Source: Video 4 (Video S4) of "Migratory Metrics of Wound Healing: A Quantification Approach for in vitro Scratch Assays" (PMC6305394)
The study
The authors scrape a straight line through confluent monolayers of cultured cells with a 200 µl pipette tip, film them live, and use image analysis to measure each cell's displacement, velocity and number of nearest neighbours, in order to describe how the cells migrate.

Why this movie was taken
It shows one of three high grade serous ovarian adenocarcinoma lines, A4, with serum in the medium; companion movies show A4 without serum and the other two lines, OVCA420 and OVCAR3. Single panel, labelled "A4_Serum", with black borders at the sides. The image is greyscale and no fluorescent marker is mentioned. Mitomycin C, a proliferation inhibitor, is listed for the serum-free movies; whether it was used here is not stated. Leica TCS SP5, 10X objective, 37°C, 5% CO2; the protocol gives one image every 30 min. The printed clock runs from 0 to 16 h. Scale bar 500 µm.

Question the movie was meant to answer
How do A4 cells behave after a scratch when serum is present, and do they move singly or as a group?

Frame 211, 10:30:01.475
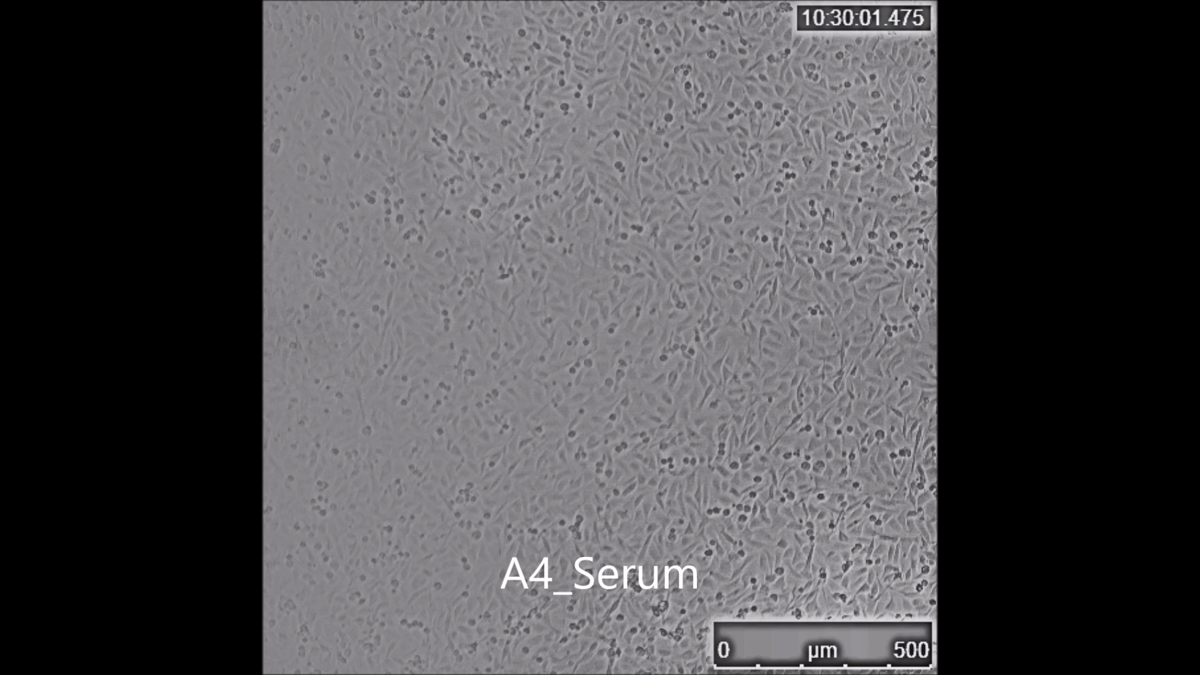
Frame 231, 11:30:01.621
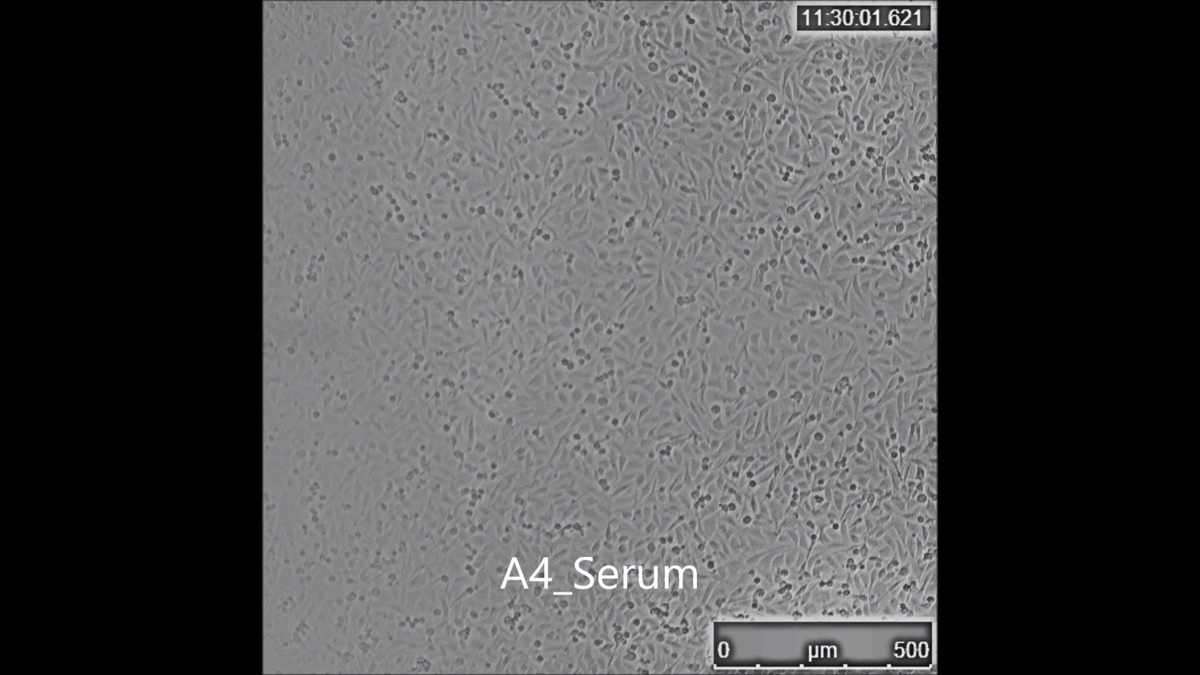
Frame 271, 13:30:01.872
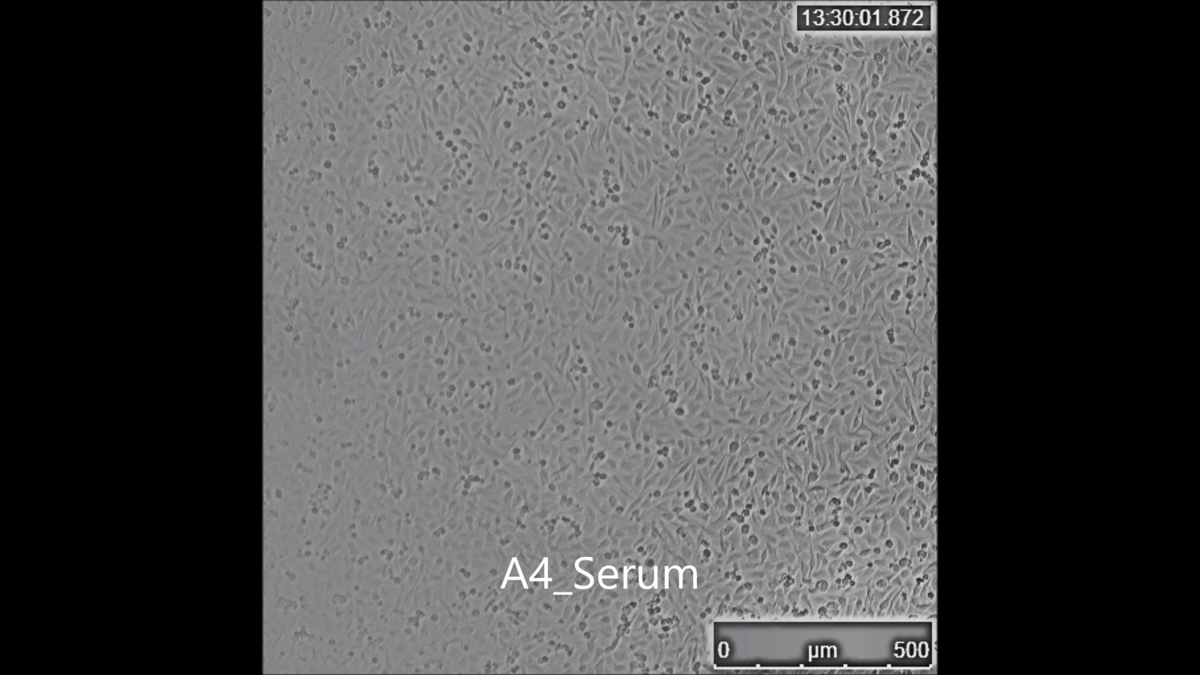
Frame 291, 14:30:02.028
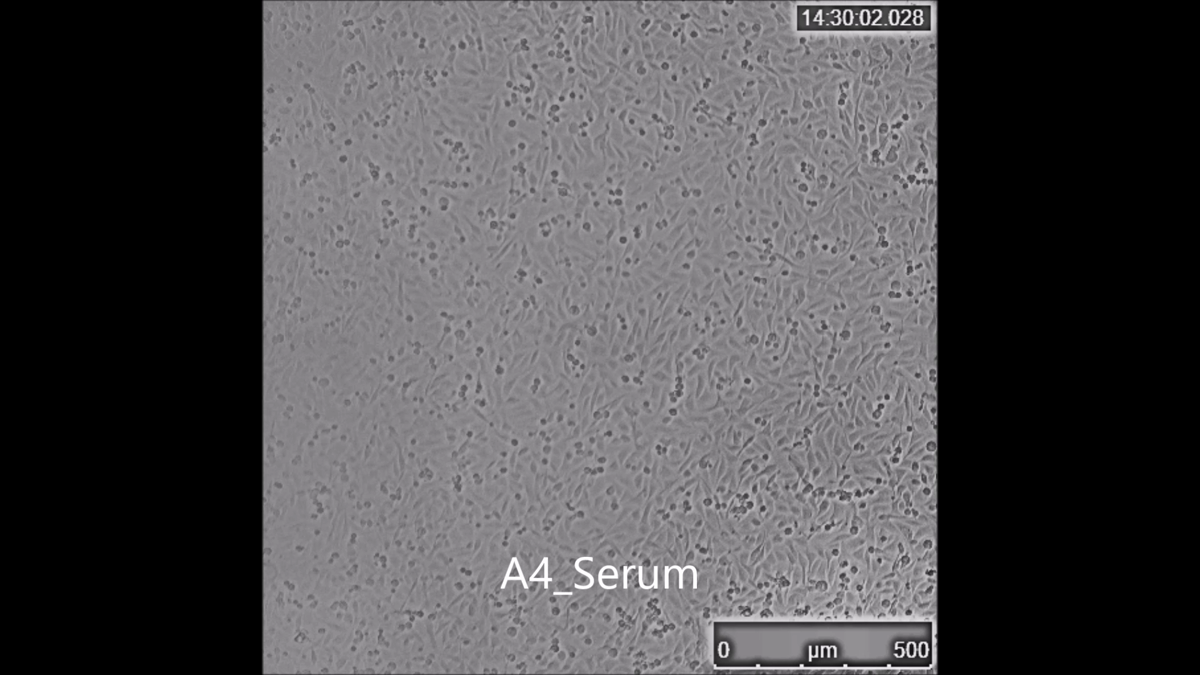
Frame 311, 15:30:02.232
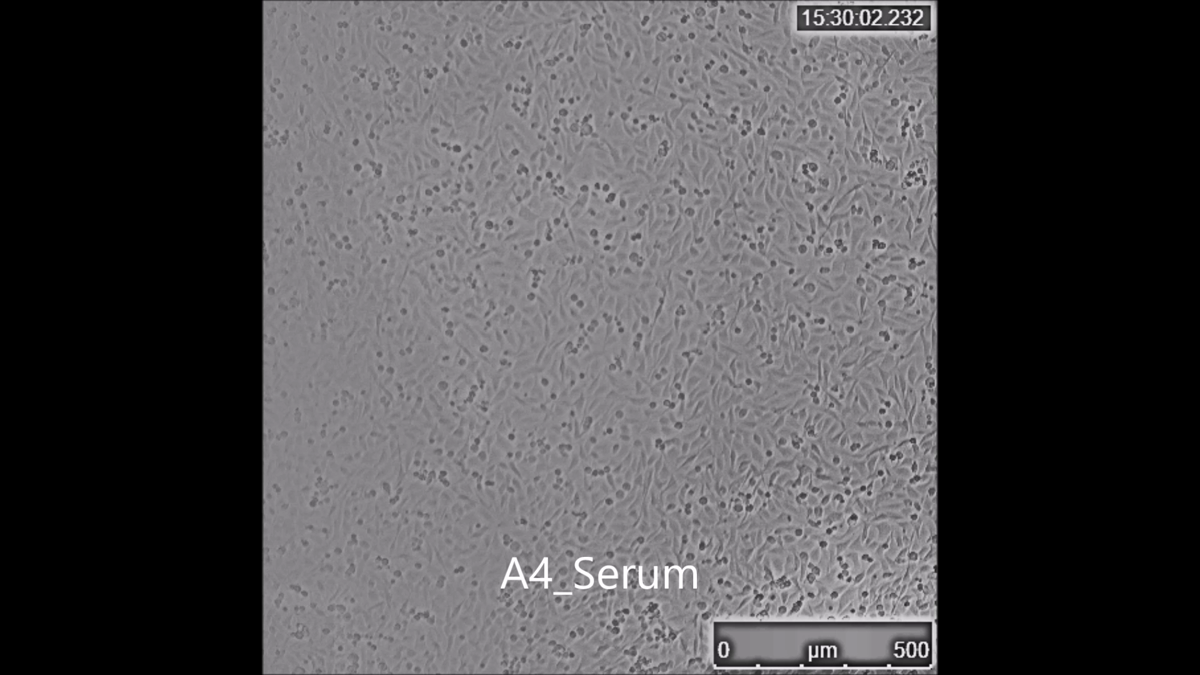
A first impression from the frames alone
Rounded cells repeatedly gather into short lines that soon break up. Seen: a short row is present at 10:30-11:00, a slanting chain near the old lower front at 12:30, and at 14:30 a row about 150 µm long plus a second short chain closer to the old front. The long row is broken by 15:00 and scattered by 15:30. Rounded cells also form clumps, so lines are not their only arrangement, but their recurrence deserves a test. Inference: weakly attached cells could be swept into seams where groups of spindle cells meet or converge, making them passive tracers of flow in the layer beneath. Beading or blebbing of one elongated cell, or serial division, are alternatives.

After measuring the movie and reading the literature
Short rows of rounded cells fit chance alignment
Rounded cancer cells on a healed cell sheet sometimes form short rows, but across 11 half-hourly images of one film the rows were no more common than expected from randomly oriented clumping.

First, what could not be tested: whether flat cells converge beneath the rows, and how many nuclei each row holds. At 30-min sampling the flat layer matches itself scarcely better than unrelated frames do, and there is no nuclear label.

After the A4 wound closes, the field is a sheet of spindle cells with several hundred dark, rounded cells on or in it. Some rows the first reader saw are there: at 11:00 a six-cell row near the old lower edge, and at 14:30 a curved string about 200 um long with a second six-cell chain beside it. The 12:30 chain is weak. The movie contains just 33 separate images, so 'soon break up' means gone at the next sample.

Are lines favoured? I detected rounded cells on the better-contrasted right side, with a detector tuned until it recovered the named rows, and counted near-straight chains. Across 11 frames there were 105, 35 and 7 chains of at least 4, 5 and 6 cells. Surrogates keeping number, density and pair spacing, without preferring lines, gave 104, 28 and 8 (p 0.43, 0.14, 0.68); the lower flank alone gave no significant excess. Planting three six-cell rows per frame raised the six-cell count fourfold, so a strong preference would be seen; fewer than about six extra long rows in the whole series would not.

Some results lean the other way. At 14:30 two long lower-flank chains occur, matched by 0 of 28 surrogates of that frame, though 8 of 28 surrogate series contain such a frame. Five-cell chains run mildly high. With an earlier detector, 16:00 was high. Serum-free A4 showed a nominal excess, but its detections mark several points in one cell; A4 with TGFb showed none.

The seam idea gets no support from orientation: across 35 chains, texture changes no more than across random axes, and chains take no particular angle to it (p 0.75, 0.19). That test had no planted seam, and the three clearest rows lie across the texture, so a weak or single event is not excluded. Rounded-cell positions persist locally for about an hour, and a loose cluster stays near the 11:00 row, which may make rows seem to recur (inference).

The paper describes A4 in serum as moving individually and never mentions rounded-cell rows. The nearest literature concerns extrusion at orientation defects, a different arrangement.

Verdict, for this one movie and one side of its field: individual rows are real, but nothing shows a process making them.

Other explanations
Swept into seams of the flat layer, about 10%. The decisive test, convergence of the flat cells, could not be run: image matching one frame apart (median 0.22-0.25) barely beats the 4 h control (0.20). The orientation test could: 35 chains of >=5 against random axes through rounded cells, texture change across the axis 26.6 vs 29.5 deg (p 0.75), axis-to-texture angle 40.7 vs 45.0 deg (p 0.19), coherence p 0.74. It lacks a positive control with a planted seam, so its negative is weak. Hint for: the three 6-cell lower-flank rows at 11:00 and 14:30 lie 58, 76 and 83 deg to the local texture, n = 3, chosen after seeing. 
Blebbing or beading of one cell, about 5% for whole rows: most beads are cell-sized and 7-12 px (16-28 um) apart; smaller granules in the middle of the 14:30 row allow a dying cell to contribute; no nuclear label. 
Serial division, about 3%: could give pairs and fours; untested. 
Stage, focus or repeated-frame artefact, about 2%: ensemble match peak at zero shift.

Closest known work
PMC10112887 (opened, passages): phase-field model, citing Saw et al. 2017 in epithelia, where extrusion correlates with half-integer orientation defects, tested against Poisson points. Same: position of out-of-layer cells relative to layer orientation. Different: point defects and extrusion events, not rows; I did not map defects. PMC7996888 (opened, passages): tracks scratch edges; the passages found by round, cluster, debris and aggregat describe no rounded-cell rows. PMC12247727 (abstract only): apoptosis differences at nematic defects in glioma. Left as new: nothing established; only one unusual row at 14:30.

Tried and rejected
Earlier detectors were dropped: they missed crowded cells or admitted flat-cell nuclei. Two were tested against surrogates. A check (7-8 per frame): no general excess, but 16:00 high. A check (strict): fewer chains than surrogates (12 of >=4 against 18.4+-3.9; looser setting 3 of >=5 against 11.4+-2.9), a deficit from missed crowded cells, including the 14:30 row, so not counted as evidence. Oriented-strip counting did not recover the row. Block-matching flow failed its own control. The 14:30 frame stayed unusual with 28 surrogates; only allowing for 11 frames makes it ordinary.

